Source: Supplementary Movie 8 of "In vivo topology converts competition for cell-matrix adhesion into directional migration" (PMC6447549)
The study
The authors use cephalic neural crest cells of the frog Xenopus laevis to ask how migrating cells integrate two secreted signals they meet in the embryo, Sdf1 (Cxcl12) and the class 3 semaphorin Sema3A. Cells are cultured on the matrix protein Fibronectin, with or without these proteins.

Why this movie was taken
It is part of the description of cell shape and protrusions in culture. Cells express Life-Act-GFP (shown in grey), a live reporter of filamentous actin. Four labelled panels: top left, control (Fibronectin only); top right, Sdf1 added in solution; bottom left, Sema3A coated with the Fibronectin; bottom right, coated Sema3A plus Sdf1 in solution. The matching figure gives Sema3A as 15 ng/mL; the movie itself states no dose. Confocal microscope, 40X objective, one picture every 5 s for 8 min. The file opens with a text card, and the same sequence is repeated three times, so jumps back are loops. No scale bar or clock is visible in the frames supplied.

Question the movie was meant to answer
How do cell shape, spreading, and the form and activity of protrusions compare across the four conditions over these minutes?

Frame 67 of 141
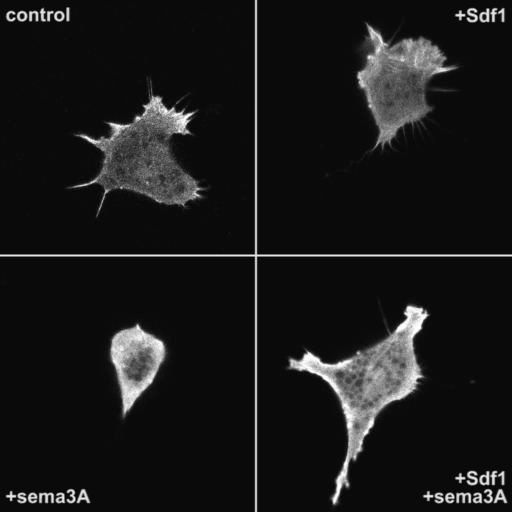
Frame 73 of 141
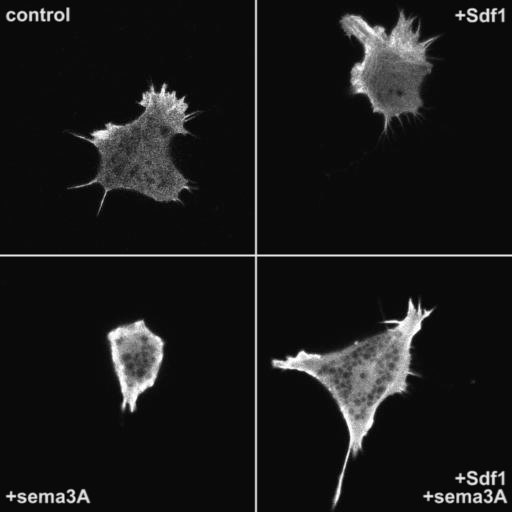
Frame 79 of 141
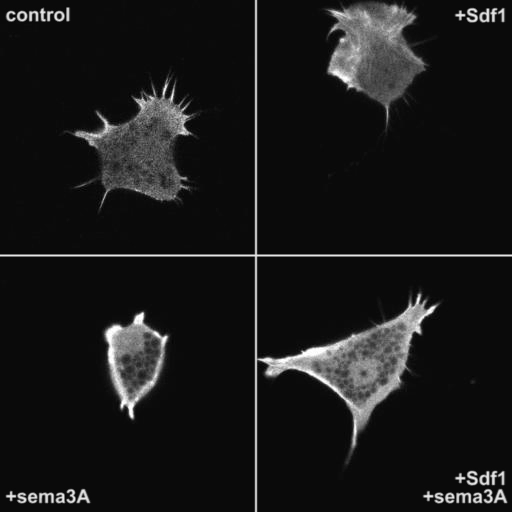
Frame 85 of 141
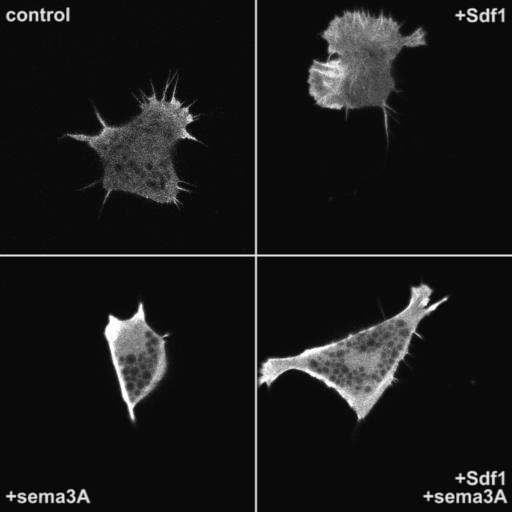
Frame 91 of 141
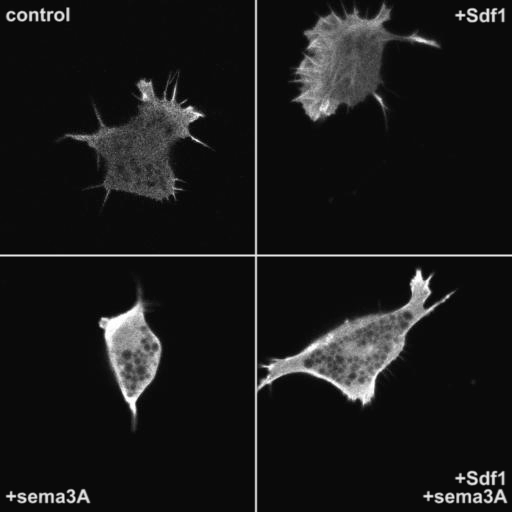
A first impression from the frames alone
Bleb-like swellings alternate between opposite flanks, with the next starting as the last one draws in. Frames: a smooth bulge with weak Life-Act-GFP appears on one flank (about 68-70), then on the opposite flank (75), where an older actin border fades inside while a rim brightens outside. The first flank swells again (about 80-88) as the other flattens into a straight bright border. Inference: contraction of one freshly rebuilt cortex could raise pressure that opens the weakest opposite patch, giving a side-to-side oscillation. Shape oscillations from cortex instability are known in poorly adherent or rounded cells elsewhere, but the background does not predict this for Sema3A, whose described effect is loss of Rac-driven protrusion. Three swellings are too few to establish a rhythm, and changes of confocal plane could exaggerate the outlines.

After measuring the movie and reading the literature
Bulge circles the edge of Sema3A-treated crest cells
In one frog neural crest cell on a Sema3A-coated surface a swelling clearly runs round the cell edge in one direction while the inside stays still, and the bulges first read as a side-to-side swing in a second such cell are probably one turn of the same motion.

What cannot be claimed comes first. Two Sema3A cells were filmed fast enough. One, in movie 9, shows a bulge travelling round its edge clearly; the other, in movie 8, probably does. Nothing tests whether Sema3A, adhesion or contraction causes it, and a rotation test corrected for window choice is not specific to the Sema3A panel of movie 8.

The swellings in movie 8 are real. After a thin tail draws in, a bulge appears on the right (frames 67-71) and a larger one on the left (74-77). The left one looks like a bleb: the old actin border stays inside, the new surface is weakly labelled, a rim then brightens outside, and the granules stay put. Some focal shift happens around the same time.

The side-to-side reading is not supported. The flanks are nearly uncorrelated. Followed at every angle, advance passes through right, top, left and bottom in order, at about 29 degrees per stored frame. That is one turn, in one cell, partly made of actin-rich protrusion.

Movie 9, made to follow microtubule ends, shows the pattern better. Its Sema3A cell carries a bulge round its edge in two continuous passes of about 280 and 460 degrees, separated by a shorter arc, a skip to the far side and a stall. The longer pass is a straight line in angle and time (R2 0.988), at about one turn a minute, and the inside of the cell does not turn. Shuffling supports it with 5- and 10-frame blocks (p 0.002), but with 15-frame blocks p is 0.060, and the one-way fraction falls from 0.87 to 0.49 once the centroid is removed, so body sway may contribute. The control and Sdf1 cells show no continuous band.

The likeliest explanation is circus movement, known from memory in loose embryonic cells: a bulge renews on one side while new cortex closes it on the other. The paper reports weaker adhesion and lower Rac1 on Sema3A, which may permit this, and also lower RhoA, which speaks against a simple rise in contraction.

The paper does not report it. Fig. 4b compresses movie 8 into one projection, and Supplementary Fig. 6 shows one still and track statistics. The nearest paper opened describes waves circling mouse blastomeres; what is left as new is the neural crest and Sema3A setting. Fast volume imaging of many cells, on Sema3A and on low Fibronectin without it, would decide.

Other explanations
1. Side-to-side oscillation (first reader): flanks nearly uncorrelated; in movie 9 intermediate angles are visited in order in two passes, though one skip of about 177 deg at frame 43 is a jump to the opposite side. About 0.15 for movie 8, 0.03 for movie 9. 
2. Independent random blebs: unlikely in movie 9 (5- and 10-frame blocks p 0.002; 15-frame blocks 0.060); open in movie 8. About 0.25 for movie 8, 0.05 for movie 9. 
3. Focus, tilt or precession: some plane change in movie 8 is likely. Against it as the whole cause: granules stay while only the left edge moves and the old border stays inside; in movie 9 the interior does not turn and area varies 4%. For it: the centroid-corrected one-way fraction in movie 9 is 0.49, so sway of the body cannot be excluded without z-stacks. About 0.15. 
4. Rotating actin-driven ruffle: movie 8 bulge is smooth and at first poor in Life-Act, against; movie 9 has no actin label. About 0.2. 
5. Generic behaviour of any weakly attached crest cell, not specific to Sema3A: not tested, about 0.5; compatible with the best explanation.

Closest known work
Nearest opened: PMC8982894 (passages read), periodic contraction waves that travel round mouse blastomeres, linked to cortical softening. Same: a shape wave circling a rounded cell. Different: contraction wave, mouse embryo, no Sema3A. 
PMC3863412 (passages read): Xenopus germ cells lose adhesion to fibronectin and form more bleb-like protrusions. Same species and adhesion link; no rotation in the passages read. 
PMC9337749 (review, passages read): raising Rac1 in Walker cells reduces blebs; fits low Rac1, no rotation in passages read. 
PMC10165398 (abstract only): partial adhesion loss triggers cortical remodelling and rounding. 
Lead only, from memory, not opened: circus movements (blebs rotating round the edge) of dissociated amphibian and fish embryonic cells; searches did not return them. 
What is left as new: the cell type and setting (cranial neural crest on Sema3A), in one clear cell and one probable cell. Searches for Sema3A or neural crest with blebs found no match.

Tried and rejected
Antiphase of flanks: weak, dropped. Threshold 100 in movie 8: mask breaks at f82 and stopped; movie 9 rerun in a check. Scan-corrected rotation test on all four movie 8 panels: not specific to Sema3A. Same test on movie 9 control and Sdf1 cells: fixed centre p 0.135 and 0.047 at 5-frame blocks, 0.277 and 0.222 at 10; centroid 0.040 and 0.032, then 0.182 and 0.399; earlier run 0.054-0.204. The Sdf1 cell drifts and is elongated. Movies 10 and 11: sampling unsuitable or unknown. Same turning sense in two cells: n=2, no meaning.

